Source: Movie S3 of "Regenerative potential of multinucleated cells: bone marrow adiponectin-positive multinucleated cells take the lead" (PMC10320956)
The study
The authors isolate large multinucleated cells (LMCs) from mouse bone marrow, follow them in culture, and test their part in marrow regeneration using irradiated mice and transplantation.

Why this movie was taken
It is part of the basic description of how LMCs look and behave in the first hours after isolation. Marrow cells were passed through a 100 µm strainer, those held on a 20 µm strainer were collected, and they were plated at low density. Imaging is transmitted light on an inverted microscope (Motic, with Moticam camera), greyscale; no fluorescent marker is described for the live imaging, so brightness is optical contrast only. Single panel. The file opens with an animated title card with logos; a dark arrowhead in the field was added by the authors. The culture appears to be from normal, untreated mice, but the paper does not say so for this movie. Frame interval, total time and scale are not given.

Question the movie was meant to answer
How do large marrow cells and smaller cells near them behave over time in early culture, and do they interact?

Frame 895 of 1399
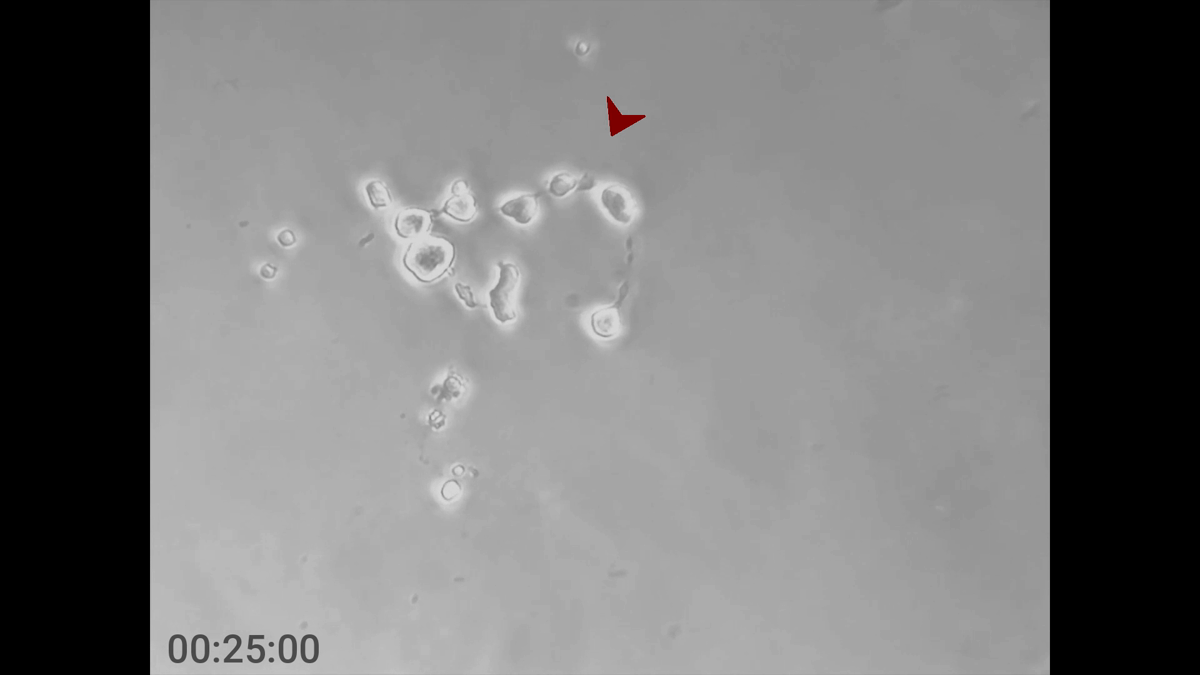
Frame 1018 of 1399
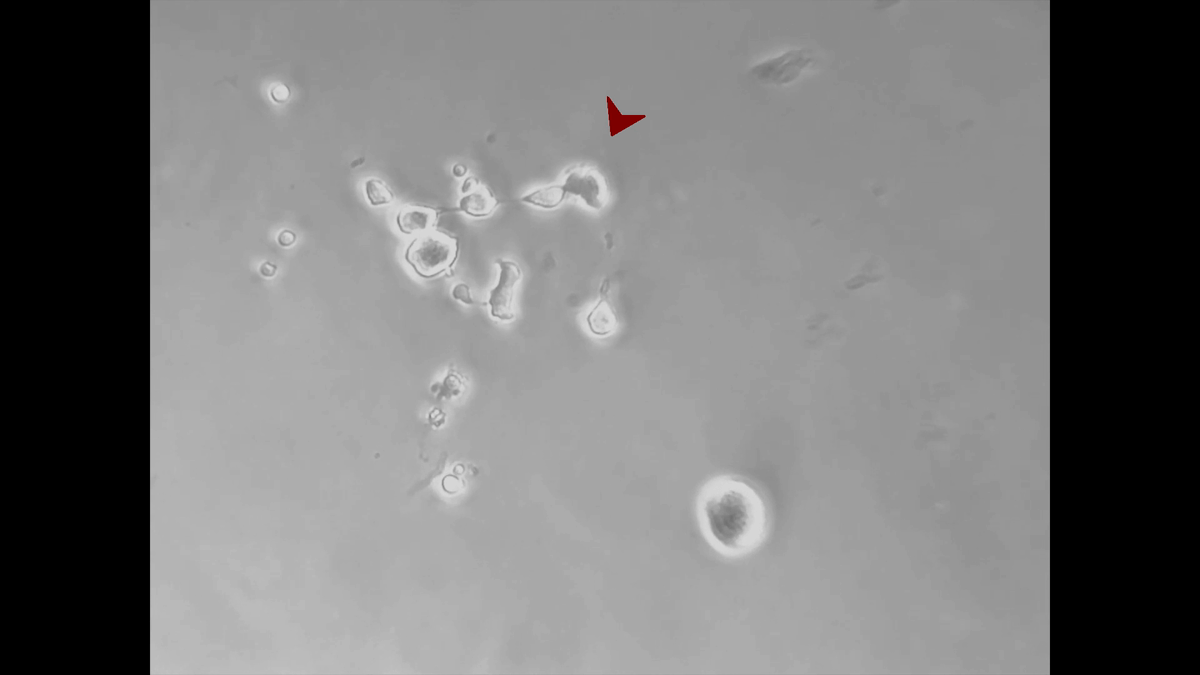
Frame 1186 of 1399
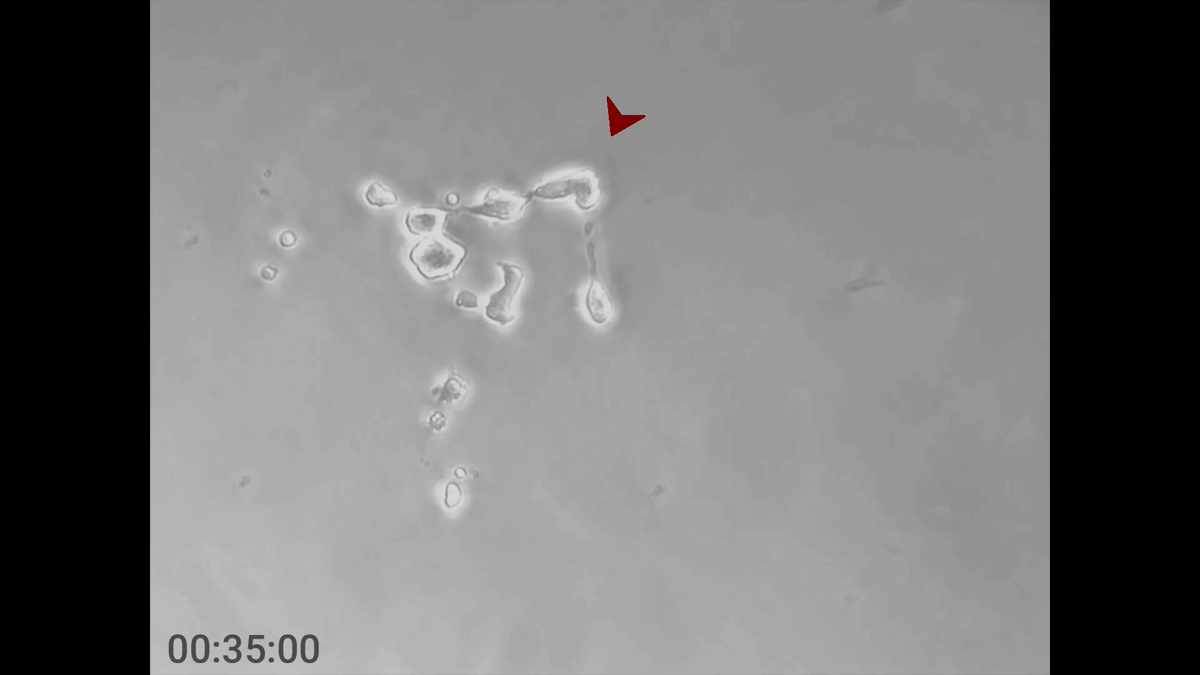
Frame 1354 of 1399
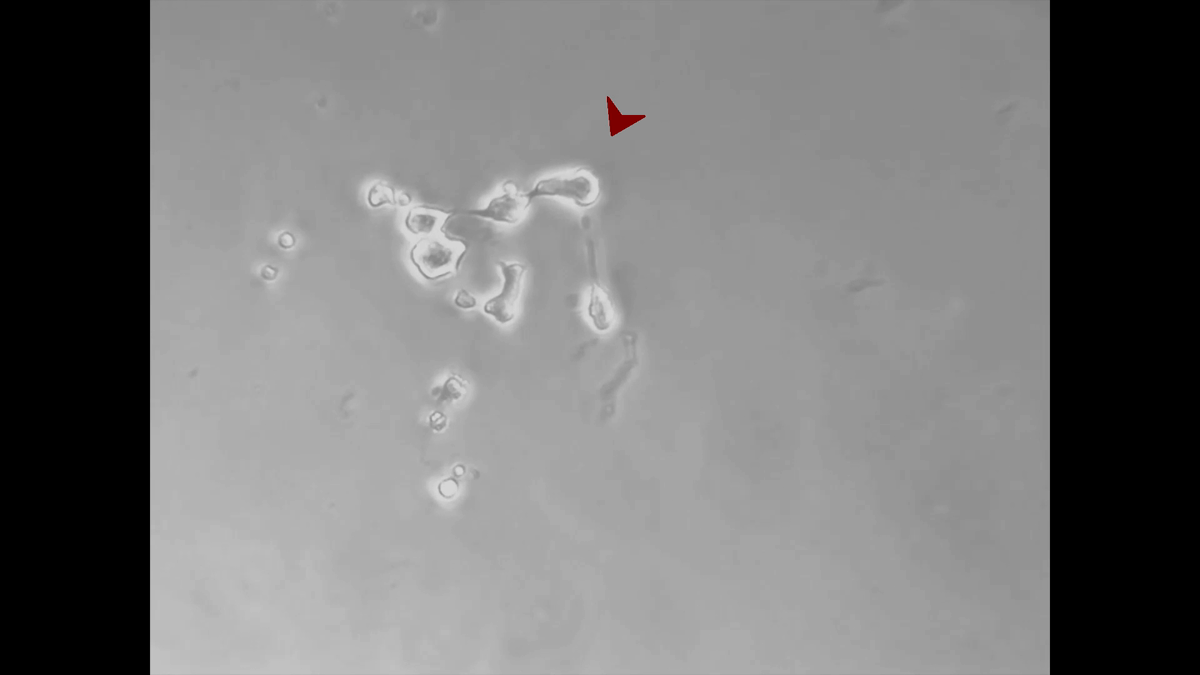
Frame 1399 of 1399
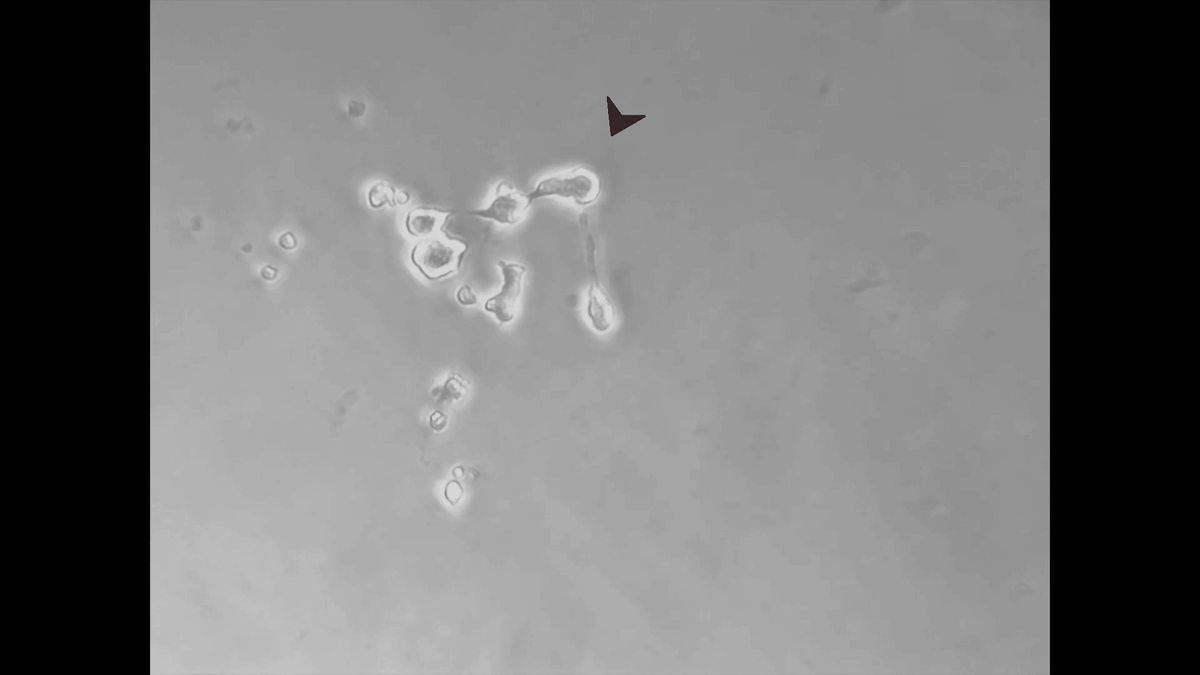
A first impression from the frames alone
A bead follows the rounded cell across an apparent gap. Seen: as the rounded cell shifts toward the tailed cell (861-976), the bead shifts the same way, while its own cell body moves little; it later stays aligned between process and joined body. Inference: a strand too thin for transmitted light, such as a membrane nanotube or retraction fibre, may couple them and transmit force. The visible gaps would then not be real separations, and the cells may have been linked from the start.

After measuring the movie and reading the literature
A bead on a fading thread follows a cell
In one group of mouse marrow cells, a small bead on a thread that was partly visible at the start moved with a shifting cell across an apparent gap, but whether the faded part of the thread still joined that cell to a third cell was not shown.

The key tests of a hidden link, membrane dye and laser cutting, cannot be run on this movie, and the one motion test of the lower gap came out against it. The case rests on 1 strand in 1 field.

Large mouse marrow cells were filmed by transmitted light. A rounded cell shifts towards a neighbour. Below it lie a small bead, an apparent gap, and a third cell with a process pointing up. The first reader proposed that the bead follows the rounded cell and that an unseen strand couples the cells.

The following is real. After drift correction, between frames 850 and 976 the rounded cell's edge moved 36 px left, the bead 26, the process 18 and the third cell's body under 4; in comparable quiet windows the bead moved at most 4 px. Bead and rounded-cell velocities correlate at 0.71 even without an abrupt step at 862-880 that may be a time cut; drift does not explain this. Flow was ordinary when the bead first moved, but high and in the same general direction at 940-1030, so it may contribute there.

Earlier frames help. At first a beaded line runs from the rounded cell's halo to the third cell. The segment that becomes the gap falls from 15.5 grey levels at frame 136 to 9.9 at 250 and 5.4 at 310, where a control line reads 4.9. So a visible early strand is supported and its later loss from view is measured. The part inside the halo cannot be tested.

Whether the faded segment survived is open. Process and bead shifted together overall, but without the step their velocities are not significantly related (r = 0.23; 38% of circular shifts as high). In the quiet period they drift slightly apart, and after 976 the bead moves further than the rounded cell's edge. I put an intact lower link at about one half. The main rival is a broken link with an independently moving process that later regrows towards the bead.

Movie S1 has one strand left behind when a round cell leaves, and another that stays straight beside a gap before swinging free; Movie S2 showed none in six frames. Neither repeats bead-following.

The paper reports cytoplasmic tunnels generally and cites this movie for fusion; Fig. 1F shows another field, and Figs S2 and S3 do not show this event. The nearest paper opened is a review of tubular links before osteoclast fusion (PMC7554939). Mechanism and strand identity are untested. This is one example of known behaviour, and a caution against reading an apparent gap as separation.

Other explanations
1. The lower link broke; the bead is on a remnant of the rounded cell and the third cell's process moves by itself, then regrows: about 0.4. For: item (a); empty gap. Against: net process shift coincides with the cell's; the bead did not collapse into the rounded cell. In Movie S1 part 2 a strand beside a visible gap (2411-2441) swings free and looks shorter at 2446-2451, but that is one event, judged by eye.
2. Medium flow moving a loose bead: about 0.05. Transient debris area and bead speed correlate weakly (r = 0.11). At 850-940 debris area was ordinary (302 px against 277-360 before) while bead speed was 0.22 px/frame against 0.02-0.05. Against me: flow proxy was high at 940-1030 (1136 px) and visible debris went down-left, the side the bead moved to, so flow may add to that part.
3. Stage drift: under 0.02.
4. A time cut near 862-880 inflating correlations: plausible. Bead-cell coupling survives excluding it; bead-process coupling does not.
5. Proplatelet shaft or dying-cell beads-on-a-string: cannot be excluded; no markers.

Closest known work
Nearest opened: PMC7554939 (passages), a review: osteoclast and macrophage precursors connect by filopodia-like tubes or nanotubes before fusion. Same: thin links between marrow-lineage cells that may join. Differs: known lineages; here the strand leads to a third cell not seen to join. What is left as new: one unlabelled example of a bead following a cell after the strand fades.
PMC10320956 (source, opened): same culture, tunnels reported; not this motion.
PMC9551289 (opened, passages): HEK293 nanotubes are elastic, about 79 pN/um, tension rises with length; visible tubes.
PMC7018976 (opened, passages): theory of beaded nanotubes.
PMC4490561 (opened, passages): beads-on-a-string from dying monocytes; similar form, death process.
PMC6211653, PMC4397066 (search openings only): megakaryocyte protrusions or proplatelets; possible identity, not tested.

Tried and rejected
First correlation run (0.09 tip, -0.54 process) rejected for tracks corrupted by a passing body. Dark spot at (573,300) rejected as reference: fixed to the optics. Line probe of the bead-to-rounded-cell link rejected: halo makes controls exceed the line. Residual strand in the lower gap at 895-928 (2.3-3.2 against controls to 1.4) looked positive but was gone at 973-1030 and is not counted. Second strand in the same field, between a large and an elongated cell, has an isolated bead but was only viewed, not tracked. My earlier claim that the early strand is unbroken from cell to cell is narrowed: the part within the rounded cell's halo cannot be seen. My earlier 0.8 for an intact hidden link is lowered to 0.5.

